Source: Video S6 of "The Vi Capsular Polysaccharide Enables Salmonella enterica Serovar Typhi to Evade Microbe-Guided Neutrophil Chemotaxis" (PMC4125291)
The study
The authors use single-cell experiments to compare how neutrophils respond to different gut bacteria brought near them, and test what the Vi capsular polysaccharide of S. Typhi and serum complement do in this response.

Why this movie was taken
It is the test of S. Typhi without its capsule. The bacteria are the ΔtviB-vexE mutant of strain Ty2, lacking the capsule biosynthesis and export genes. One initially quiescent human neutrophil is held by suction at the tip of a micropipette (inner diameter 2-3 µm), in medium containing human serum. According to the caption the bacteria are held by laser tweezers, so no second pipette is expected, and are brought stepwise close to the cell; they may be moved during the recording. Single greyscale transmitted-light view, no fluorescent marker is mentioned. 330 frames; no clock or scale bar is printed, and frame interval and pixel size are not given.

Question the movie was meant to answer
Does a human neutrophil respond to nearby S. Typhi that lack the Vi capsule, and if so, how and where on the cell?

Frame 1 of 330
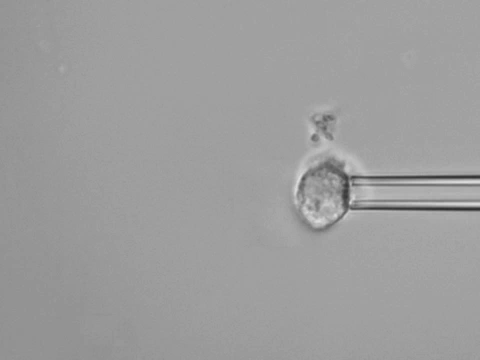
A single human neutrophil is being asked whether it can sense S. Typhi at a distance once the bacteria lack their Vi capsule. The gentle suction of the pipette holds the cell without a surface to crawl on, so any protrusion it makes should reflect chemical signals rather than adhesion. From other work, serum complement reacting with an exposed bacterial surface releases the small fragments C3a and C5a. C5a in particular diffuses to G-protein-coupled receptors on the neutrophil, which drive actin assembly on the side receiving most signal. Vi normally limits complement deposition, so its loss should favour this signalling; formyl peptides from the bacteria are another possible attractant.

The bacteria form a small clump of several cells beside the neutrophil's flank, not touching it, about a third of a cell diameter away (perhaps 3 µm, judging from the pipette bore). The neutrophil keeps a compact, granule-filled body, but it is not a smooth resting sphere: its outline is angular, and a small, rough, granule-poor fringe rises on the side facing the clump, nearer the pipette. This is probably an early actin-rich ruffle, so the response may already have begun, but one frame cannot separate that from a pre-existing irregularity or deformation by suction.

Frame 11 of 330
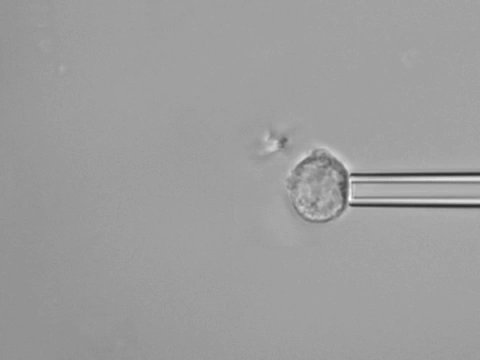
The neutrophil's fringe now behaves like a real, short-lived protrusion, which argues against simple deformation by suction. It first extends into a taller, granule-poor cone on the flank that the bacteria had faced. As the clump is carried around the cell, away from the pipette, the cone stays at its original site for several frames, and by the current frame only a small knob remains there. The body has rounded up, so the angular outline noted earlier was transient.

The lag is what one would expect if local actin assembly outlasts its stimulus briefly, then disassembles while cortical tension pulls the membrane back. C5a from the displaced bacteria is a plausible stimulus, though nothing here identifies it. Fine bumps now roughen the free flank, nearer the clump's new position, and may be the start of a redirected response. Focus also shifted just before this frame, so both the retraction and the new bumps need confirmation. The bacteria remain separate from the cell, so contact is not needed for what is seen.

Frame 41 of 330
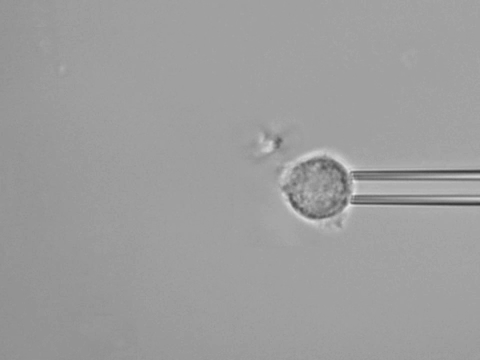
The neutrophil redirects its protrusion toward the bacteria's new position, so the fine bumps noted earlier were the start of a second response. The old knob sinks back while the bumps grow into a rough fringe, then a broad, granule-poor pseudopod on the free flank, peaking about midway through the interval. It covers the side nearer the clump, though its tip points somewhat away from the bacteria, and no contact is visible. Moving the front with the source suggests that receptor signalling restarts actin assembly where attractant is highest; complement-derived C5a remains the likely but untested candidate.

The pseudopod then shortens to a small point although the clump has barely moved. Receptor desensitisation, weaker attractant release or self-limiting actin waves could explain this, but focus shifts too, so part of it may lie out of plane. A small, ragged protrusion now appears near the pipette on the flank away from the clump. The front is therefore not strictly locked to the bacteria: the cell may be broadly primed, or sensing another source.

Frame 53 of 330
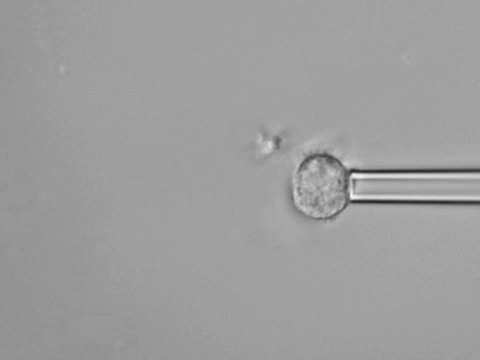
The neutrophil dismantles both existing protrusions while probably starting a third on the flank nearest the clump. The point left from the second pseudopod sinks into the body over the first half of the interval, and the ragged protrusion near the pipette shrinks more slowly to almost nothing. Both losses appear across frames at similar focus, so they are real retractions, probably actin disassembly with cortical tension rounding the cell.

As they disappear, a faint, blurred veil persists and broadens over the flank between the clump and the pipette, with fine bumps now at its base. This is probably a thin new protrusion rising out of the focal plane. The bacteria have hardly moved and remain separate, so a changed position cannot explain the switch. Fronts may compete for a limited pool of signalling or actin components, or membrane tension may suppress the weaker ones, letting the side with most attractant win. The protrusion away from the clump was thus short-lived, which weakens the idea of a second lasting source.

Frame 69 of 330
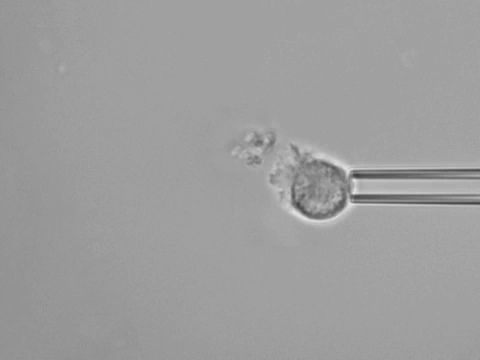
The neutrophil commits to its clearest directed response so far: a ragged, granule-poor protrusion builds on the flank facing the bacteria. Its first clear tuft appears at the same moment as the clump opens from one compact spot into several separate rods, some a little nearer the cell, with the cell's focal plane steady. Bacteria turning in the trap, or newly caught ones, may therefore have made the source stronger or closer just as the front began; the match in time does not prove this. The tuft then lengthens into several ridges or fingers, and by the current frame it spans a broad front with two forward-reaching edges. Another focus shift just before may exaggerate this last widening.

The opposite side and the flank beside the pipette stay nearly smooth, so actin assembly is now concentrated in one front, as expected if the strongest attractant signal comes from the clump. Exclusion of granules fits a dense actin network. The spread edges could be an early cup-like front, but a single focal plane cannot show this.

The bacteria stay close to their previous place and a visible gap remains, so a diffusible cue is still favoured. The earlier veil lay nearer the pipette, so it may not have been this front's precursor.

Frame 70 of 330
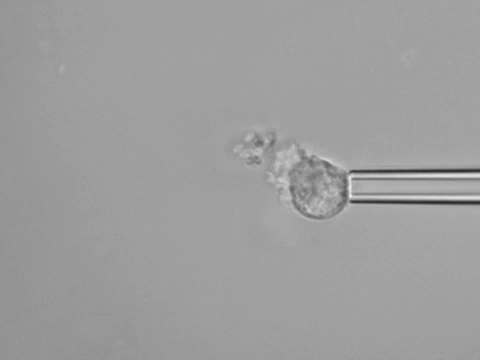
The neutrophil keeps its single front aimed at the bacteria, and nothing in this one-frame step can be called new growth. The focal plane has moved, as the changed look of the pipette walls shows, so the softer cell edge and altered granule texture are optical.

The new plane does help with the front's structure. Between the two forward-reaching edges seen before, the protrusion now looks like a lumpy, granule-poor mass joined to the body. The edges are therefore probably folds of one broad, three-dimensional pseudopod rather than separate fingers, as would fit actin assembly over a wide patch of membrane facing the attractant. A hollow cup remains possible, because its wall could look filled in at another depth.

The clump has not visibly moved and a narrow gap still seems to separate it from the pseudopod, though contact above or below this plane cannot be excluded. The flank opposite the bacteria stays smooth, so the cell remains polarised.

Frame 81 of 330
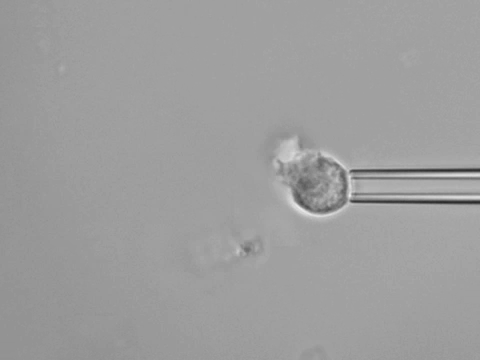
The neutrophil consolidates its front toward the bacteria, then keeps it in place after the bacteria are taken away. The ragged edge farther from the clump is drawn in first, while the body briefly stretches along the cell-to-clump axis and granular cytoplasm enters the base of the protrusion. Body and front then separate again at a shallow neck as the body rounds, probably because cortical tension opposes the forward push while suction anchors the rear.

The clump draws back slightly, leaving a clear gap, and is later carried to another side of the cell, about a cell diameter away. The pseudopod neither stretches nor follows, which argues against the hidden attachment considered earlier. The clump also looks smaller and blurred, so some bacteria may lie out of focus or have been lost.

A clear, granule-poor lobe still caps the old front, although its brightness is partly defocus. The flank now facing the bacteria stays smooth: the actin front outlasts its stimulus, as after the first move, and no redirected response is visible yet.

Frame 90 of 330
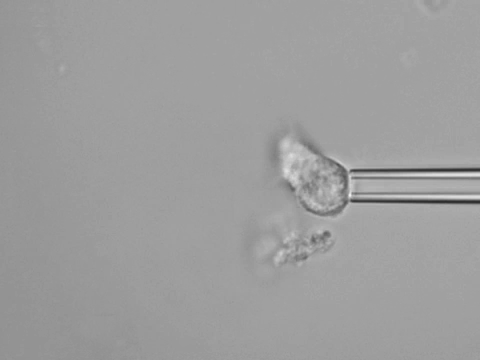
The neutrophil keeps its old front and feeds cell body into it, although the bacteria are now on a different side. The clump is carried around to the flank beside the pipette and held about a third of a cell diameter away. The clear lobe first becomes a taller, more ragged cone. The neck seen earlier then fades over several frames at steady focus as granular cytoplasm fills the base, so body and front merge into one tapering shape. Focus jumps only just before the current frame, after the taper has formed, so the merging is real.

Cortical contraction pushing cytoplasm into a persisting actin-rich front would explain this. A small attractant should redistribute quickly by diffusion, so the persistence probably reflects internal polarity memory. The flank facing the clump stays smooth, with no redirected response yet.

The clump now resolves, in a single step, as an elongated mass of many bacteria. Faint blurred material trailed the clump before, so much of its earlier shrinkage was probably bacteria lying out of focus. Newly caught bacteria cannot be excluded, and the strength of the attractant source may have changed as the mass came into view.

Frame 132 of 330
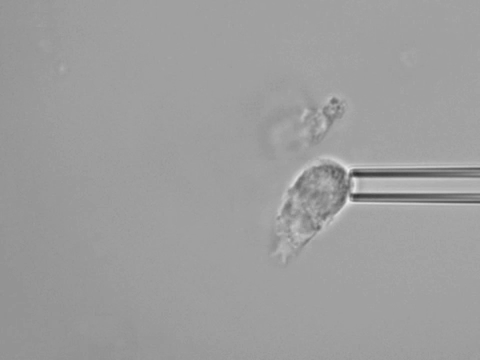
The neutrophil abandons its old front and builds a new one toward the bacteria, so the polarity memory proposed earlier is temporary and can be overridden. Early in the interval the old cone collapses and the body rounds, while thin ruffles rise on the previously smooth flank facing the clump. Ruffling then spreads onto the free flank before concentrating into a thick, granule-poor pseudopod aimed broadly at the bacteria. Receptor signalling probably starts actin assembly over a wide patch, after which competition or membrane tension narrows it to one front.

The clump is drawn back as this front grows, then carried to the opposite side, with no visible contact. Yet the pseudopod stays and narrows into a ragged tip, with granular cytoplasm filling its base, so the cell now points away from the clump. Body contraction behind a persisting actin front would again explain this. The flank now nearest the bacteria remains smooth, with no redirected response yet.

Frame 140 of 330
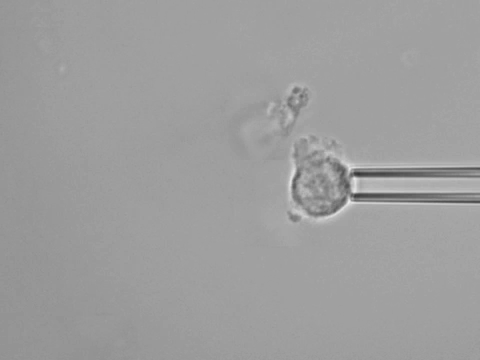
The neutrophil reverses its polarity, replacing the front that pointed away from the bacteria with one facing them. A thin, rough rim is already rising on the near flank while the old front is still almost full length; the two then change together, the new rim growing into a ragged, granule-poor front as the old taper shortens to a small knob and the body rounds. The focal plane is similar at both ends of the interval, so this exchange is real.

The overlap suggests that the old front need not collapse first. A new actin-rich front probably draws signalling or cytoskeletal components away from it, or raises membrane tension, while cortical contraction pulls the remnant in.

The clump shifts along the cell, away from the pipette, later in the interval, and the front's tallest lobe now stands nearest it. Growth began before this shift and across a visible gap, again favouring a diffusible cue such as C5a, though the gap is now narrow enough that contact out of plane cannot be excluded.

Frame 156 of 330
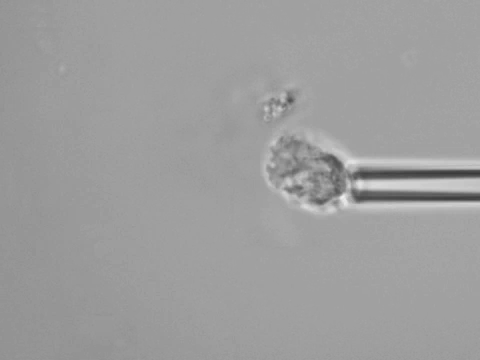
The neutrophil enlarges its new front into a broad pseudopod, nearly as wide as the body behind it. The granule-poor cap first thickens until the trailing end of the clump almost reaches it. In one step the clump then rearranges: that end disappears, the clump becomes more compact, and the gap widens again. Bacteria may have turned in the trap or been lost, so the source may be smaller as well as farther away. The front nevertheless keeps growing, and it spreads and shifts toward the free end, away from the pipette, while the clump is held still. Granular material later appears within the lobe, suggesting cytoplasm is entering as the actin-rich front expands, although a new focal plane exaggerates the final merging of lobe and body.

The old knob is not simply pulled in, as I suggested; it persists while travelling along the far flank toward the pipette, and is no longer resolved in the current plane. Rearward cortical flow from the new front could carry it there. But front and knob move around the cell in the same sense, so the cell may also be rolling at the pipette mouth, and not all of the front's shift need be chemotactic steering. The near-approach leaves brief contact out of plane possible, but growth continues across a visible gap.

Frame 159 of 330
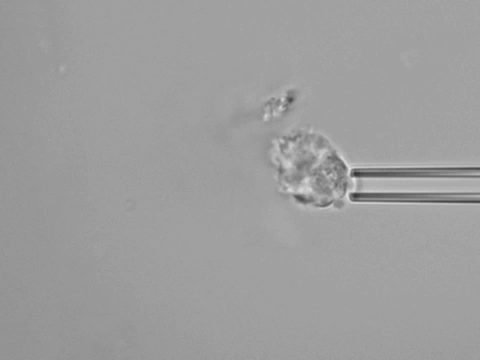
The neutrophil holds its broad front toward the bacteria. The focal plane sweeps through the cell here, so changes in granule contrast and outline over these three frames cannot be read as new growth.

The sharper planes do clarify how the cell is organised. A compact, rounded, granular body sits at the pipette mouth, and a wide, ridged lobe spreads from it toward the clump and the free end. Body and lobe are therefore still distinct, and their apparent merging in the last note was largely defocus. The ridged margin suggests many local sites of actin assembly across one wide front rather than a single narrow tip.

A small knob is visible again on the far flank, right beside the pipette. It is probably the remnant of the old front, carried rearward but not fully absorbed; cortical flow and rolling of the cell both remain possible. The clump has not moved and a visible gap remains, so the front is being maintained without evident contact.

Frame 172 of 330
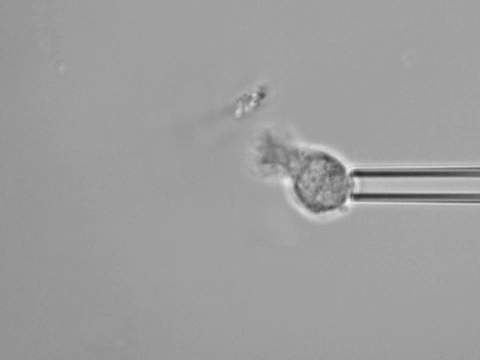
The neutrophil concentrates its broad front into a single, narrow pseudopod, then steers it toward the bacteria. Ruffles on the free end shrink while the side near the clump extends into a granule-poor column. A focus change coincides with this narrowing, but the narrow shape persists. The granular body rounds up and a neck forms at the pseudopod's base, probably because actin assembly is focused at one site while cortical tension contracts the rest.

The column at first points to the pipette side of the clump. It begins to swing toward the bacteria while they have only been drawn back slightly, so this first turn corrects its aim and is not a reaction to their later move. The clump is then carried in two steps toward the free end, and the pseudopod keeps turning the same way, its base shifting along the body too. The small knob stays beside the pipette, so rolling is unlikely to explain the turn. Unlike the earlier replacement of fronts, an existing pseudopod reorients, as expected if actin assembly is biased toward the attractant-rich side of its tip. In related work, pipette-held neutrophils also turn a pseudopod to follow a slowly moved target (PMC5445147).

The tip ends splayed and frayed, though partly blurred, and overshoots, pointing roughly 20 degrees nearer the free end than the clump. No contact is visible, so a diffusible cue remains favoured.

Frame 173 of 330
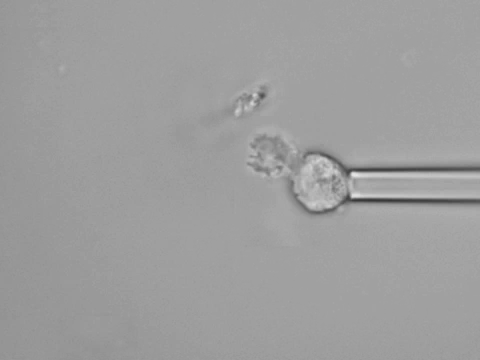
The neutrophil keeps its pseudopod beside the bacteria, and this one-frame step shows no new growth: the focal plane has jumped, as the changed look of the pipette walls and body rim shows. The new plane reveals that the tip I called splayed and frayed is a rounded, ruffled head with a scalloped margin, joined to the compact granular body by a narrower, paler neck. The scallops are probably many small membrane folds, each pushed out by local actin assembly, while cortical tension keeps the neck and body contracted.

The clump looks almost unchanged although the pipette does not, which suggests that the optical trap carries the bacteria with the focal plane. If so, earlier focus shifts may also have changed the bacteria's depth relative to the cell, and thus the direction of the attractant. The head is now sharp alongside them, so the pseudopod probably extends partly in depth too. A clear gap remains, again favouring a diffusible cue.

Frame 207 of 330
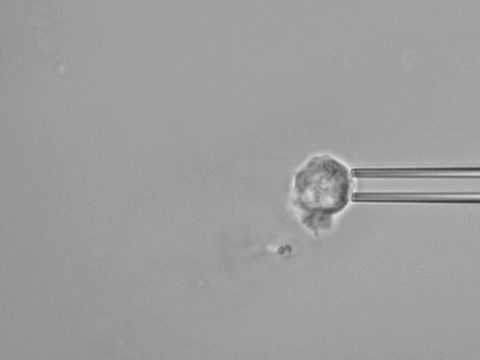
The neutrophil again rebuilds its front toward the bacteria, this time by almost complete rounding first. The clump is carried to the opposite flank early on, yet the old pseudopod persists and becomes a ragged taper as granular cytoplasm fills its neck, pointing away from the bacteria. Meanwhile a separate pale, granule-poor lobe rises beside the pipette on the flank opposite the clump, so the cell briefly makes a new protrusion on the wrong side. Both then shrink to a few small knobs as the body rounds; focus shifts during the collapse, but the rounded shape persists. Actin disassembly and cortical contraction probably drive this.

Only then do small ruffles rise on the flank facing the clump and grow into a lumpy, granule-poor pseudopod aimed broadly at it, across a visible gap. Unlike the earlier overlapping exchange, little new front is visible near the bacteria before the old one is lost. The misplaced lobe suggests that actin assembly can restart at several sites before the attractant selects one, although early growth out of plane could be missed. Waning signal on the old side could also destabilise its front.

The clump finally looks much smaller while the pipette looks similar, so some bacteria may have turned in the trap, moved in depth or been lost.

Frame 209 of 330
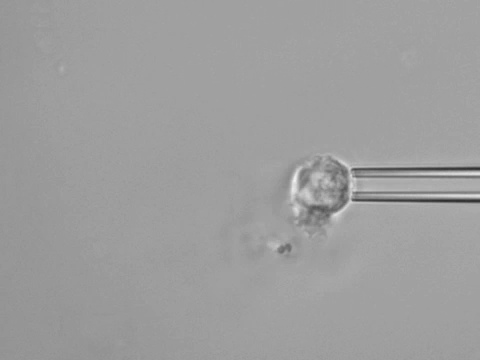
The neutrophil keeps its new pseudopod on the flank near the bacteria and probably broadens it toward them. The focal plane sweeps away and most of the way back in these frames, so only modest growth can be claimed. Near the original plane, the ragged margin now reaches further round toward the free end and the clump, and a fainter, frilled tip lies beyond a darker base. These are probably folds of one actin-rich front extending through several depths. A few small bumps persist on the opposite flank, probably remnants of the old front, and a visible gap to the bacteria remains.

The clump stays nearly unchanged while cell and pipette blur, strengthening the idea that the trap carries the bacteria with the focal plane. The attractant source may therefore move briefly in depth too. This makes simple defocus a weaker explanation for the clump's smaller appearance; bacteria turned or stacked along the beam, or lost from the trap, are more likely.

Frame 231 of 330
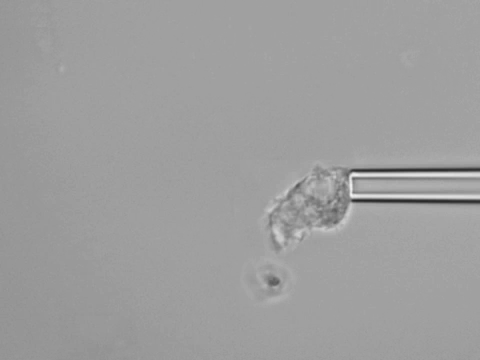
The neutrophil resolves two competing protrusions into one front and then stretches its whole body toward the retreating bacteria. While the pseudopod nearer the clump lengthens, a second ragged, granule-poor lobe rises between the free end and the flank opposite the bacteria, so the bumps I called remnants of the old front may have been its beginning. It then shrinks to small knobs as the pseudopod nearer the bacteria grows longer, which fits competition for signalling or actin components, or suppression by membrane tension.

Early in the interval the clump briefly resolves as many bacteria, with a second group standing beyond it, farther from the cell. One frame later that group has faded and the clump is a compact spot, so some bacteria were probably lost from the trap while others lined up along the beam.

The pseudopod then swings toward the clump, its neck widens, and granular cytoplasm fills it until body and front form one tapering cell. Contraction of the rear behind a growing actin front probably drives this. Although the clump is drawn back in small steps, roughly half a cell diameter overall, the tip keeps pace across a visible gap. Unlike earlier elongations, this one points at the bacteria, so the cell pursues them, probably following a diffusible cue, while suction holds its rear.

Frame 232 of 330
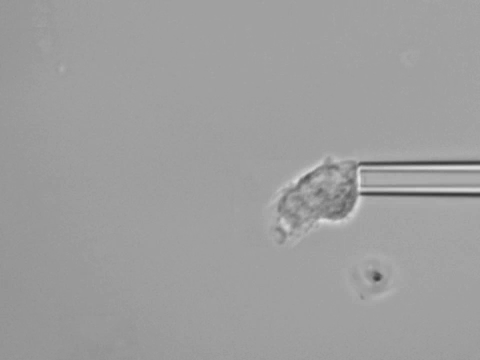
The neutrophil keeps the elongated shape of its pursuit, although the bacteria have just been taken away from its tip. In this single step the clump is carried round toward the pipette side and held about a cell diameter from the body. The pseudopod still points to where the bacteria were, and granular cytoplasm still runs from the rear into the taper. The rounded flank now facing the clump is smooth, with no visible ruffle.

This is too soon to show a response: a diffusible attractant gradient must re-form, and the existing actin front must lose its advantage. The unchanged shape does show that the cell was not tethered to the clump, since the tip was not dragged along, so the elongation was probably driven by the cell itself. The pipette shifts slightly and takes the cell with it, and focus changes a little, so the tip's paler, more frayed look is not evidence of retraction.

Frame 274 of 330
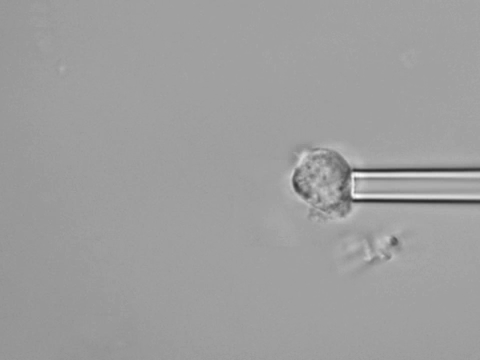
The neutrophil gives up its pursuit shape and rebuilds its front on the flank facing the bacteria, but this front is unstable. After the clump is brought close beside the pipette, the old taper shortens into a blunt body while a small ruffle rises near the bacteria. The two overlap, as in the earlier reversal. The ruffle becomes a granular pseudopod with a blurred veil as the clump is drawn back across a visible gap.

The clump is then shifted about two-fifths of a cell diameter along the pipette, yet the pseudopod turns the other way, toward the free end. It narrows and shrinks to a knob, mostly while the bacteria are still and the gap to them widens. A ragged rim briefly appears over the free end and far flank, but a focus change makes its extent uncertain. Late in the interval the bacteria are brought about a quarter of a cell diameter closer, and a low, granule-poor ruffle rises facing them beside a rounded body. Weaker attractant at a greater distance could explain both the loss and the recovery, but not why the front turned away; receptor adaptation or competing actin sites may add to this wandering.

The clump again resolves as several bacteria in a single step, so turning or stacking in the trap explains at least part of its earlier small appearance.

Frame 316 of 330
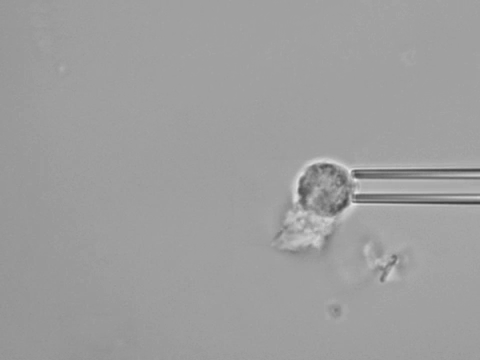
The neutrophil turns the low ruffle into a large, sustained pseudopod on the flank facing the bacteria, but steers it imprecisely. Ruffling first spreads around that flank and the free end. The clump turns, is moved a little toward the pipette and is drawn back about a quarter of a cell diameter, close to where it stood when the previous front shrank. Granular cytoplasm nevertheless enters the front, which then narrows to a taper with the bacteria almost still. Growth at this distance weakens my suggestion that weaker attractant caused the earlier shrinkage; receptor adaptation or competing actin sites remain possible.

The bacteria stay still, yet the front broadens into two lobes, a granular one toward the free end and a clearer one nearer the clump, while the body rounds behind a neck. The lobe toward the free end breaks into knobs and is drawn in, as if the better-aimed lobe were winning. The clearer lobe then itself tilts toward the free end, and it ends as a granule-poor, ragged, sheet-like mass whose farthest tip points away from the clump. A focus change midway exaggerates its pale look, but this last tilt follows at nearly steady focus. Probably actin fronts split and compete within a broad region biased by the attractant, so the flank is chosen better than the exact angle. A clear gap remains.

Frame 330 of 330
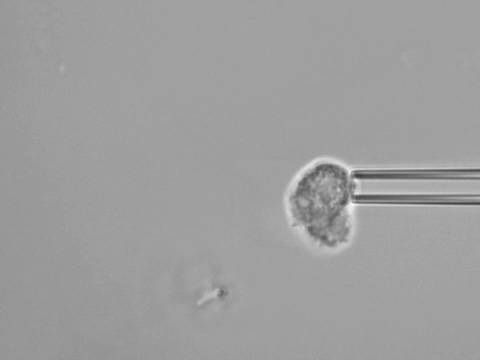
The neutrophil corrects its misdirected front, replacing the sheet that pointed away from the bacteria with a lobe on the side nearer them. The sheet first keeps its pointed tip, then breaks into several ragged knobs while a rounded, granule-poor lobe emerges beside the pipette, facing the still-separate clump. This supports competing actin fronts biased by the attractant.

The clump is then carried past the free end and held nearly two cell diameters away. The knobs shrink to small bumps, although a focus change may exaggerate this, and granular cytoplasm fills the remaining lobe. It still points roughly to where the bacteria were, the same short-lived persistence as before, and no redirected front is visible when the movie ends.

Overall, this cell repeatedly forms fronts toward nearby capsule-deficient S. Typhi without visible contact, with delays and steering errors. That favours a diffusible attractant, probably C5a, but only blocking complement or its receptor could identify it.

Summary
A suction-held neutrophil probably senses attractant from capsule-deficient S. Typhi, such as complement C5a, through surface receptors. These would drive local actin assembly while cortical contraction retracts other sites; none of these molecules is visualised. Times are frame numbers because the interval is unknown.

At frame 1 a small ruffle already faces the bacteria. As the clump is moved, the cell abandons that protrusion by frame 41 and builds a clear front toward the bacteria by frames 69-70, starting as the clump opens into several rods (60). After another move the old front persists to frame 90, then a new one replaces it by frame 132. The cell reverses polarity by 140, broadens that front by 156, and steers it by 172. It rounds up, after briefly raising a lobe on the wrong side, and rebuilds on the opposite flank by 207-209, then elongates after the retreating bacteria by 231. Later fronts wander and split (232-316). At frame 330 the bacteria are far away and the remaining lobe has not followed.

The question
Yes: this neutrophil responds to nearby S. Typhi lacking Vi, by extending granule-poor, probably actin-rich pseudopods from the flank nearest the bacteria, usually across a visible gap. Frames 53-70, 90-140, 159-172 and 173-231 show this best, because fronts form or turn toward several clump positions. Aim is imperfect: old fronts persist after moves, and some protrusions point away (frames 41, 189 and 316).

The movie answers whether and where clearly for this cell, but how only partly. Responses without visible contact favour a diffusible cue, yet out-of-plane contact cannot always be excluded, notably near frame 142. The cell already has a ruffle at frame 1, so no quiescent baseline is shown.

This movie alone tests neither Vi nor C5a, but the study's companion recordings fit both. In sampled frames, a human neutrophil near encapsulated S. Typhi in serum shows only low ruffles, though those bacteria are often held farther away, and one near E. coli in heat-inactivated serum stays round before contact. A mouse neutrophil extends pseudopods toward the capsule-deficient mutant, whereas one lacking the C5a receptor stays round with the bacteria close by. Each is a single cell. In related single-cell work, responses across a gap needed serum and were attributed mainly to C5a, not formyl peptides (PMC5445147).

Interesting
1. The cell changes direction in different ways: overlapping exchange of fronts (132-140), turning an existing front (163-172, beginning before the clump is carried sideways), and near-complete collapse before regrowth (173-207). The outcome may depend on the angle of the move or the front's age. I am fairly sure of the shapes, less of the cause. Test: move the trap through set angles while imaging F-actin in three dimensions.

2. Fronts shrink, wander or split while the bacteria barely move (11-53, 291-319). Receptor adaptation or competing actin sites could explain this, but attractant release may vary: the clump rearranges abruptly (60, 90, 143, 210, 249), and some bacteria were probably gained or lost. Larger sources are expected to give higher attractant concentrations (PMC5445147). Confidence is moderate. Test: apply a constant C5a gradient from a pipette and image actin and PI3K activity.

3. Granular cytoplasm fills fronts that later point away from displaced bacteria (81-90, 173-207), suggesting that contraction continues briefly on remembered polarity. The lag is well supported; the mechanism is a guess. Test: inhibit myosin II or ROCK and measure filling and persistence after a move.

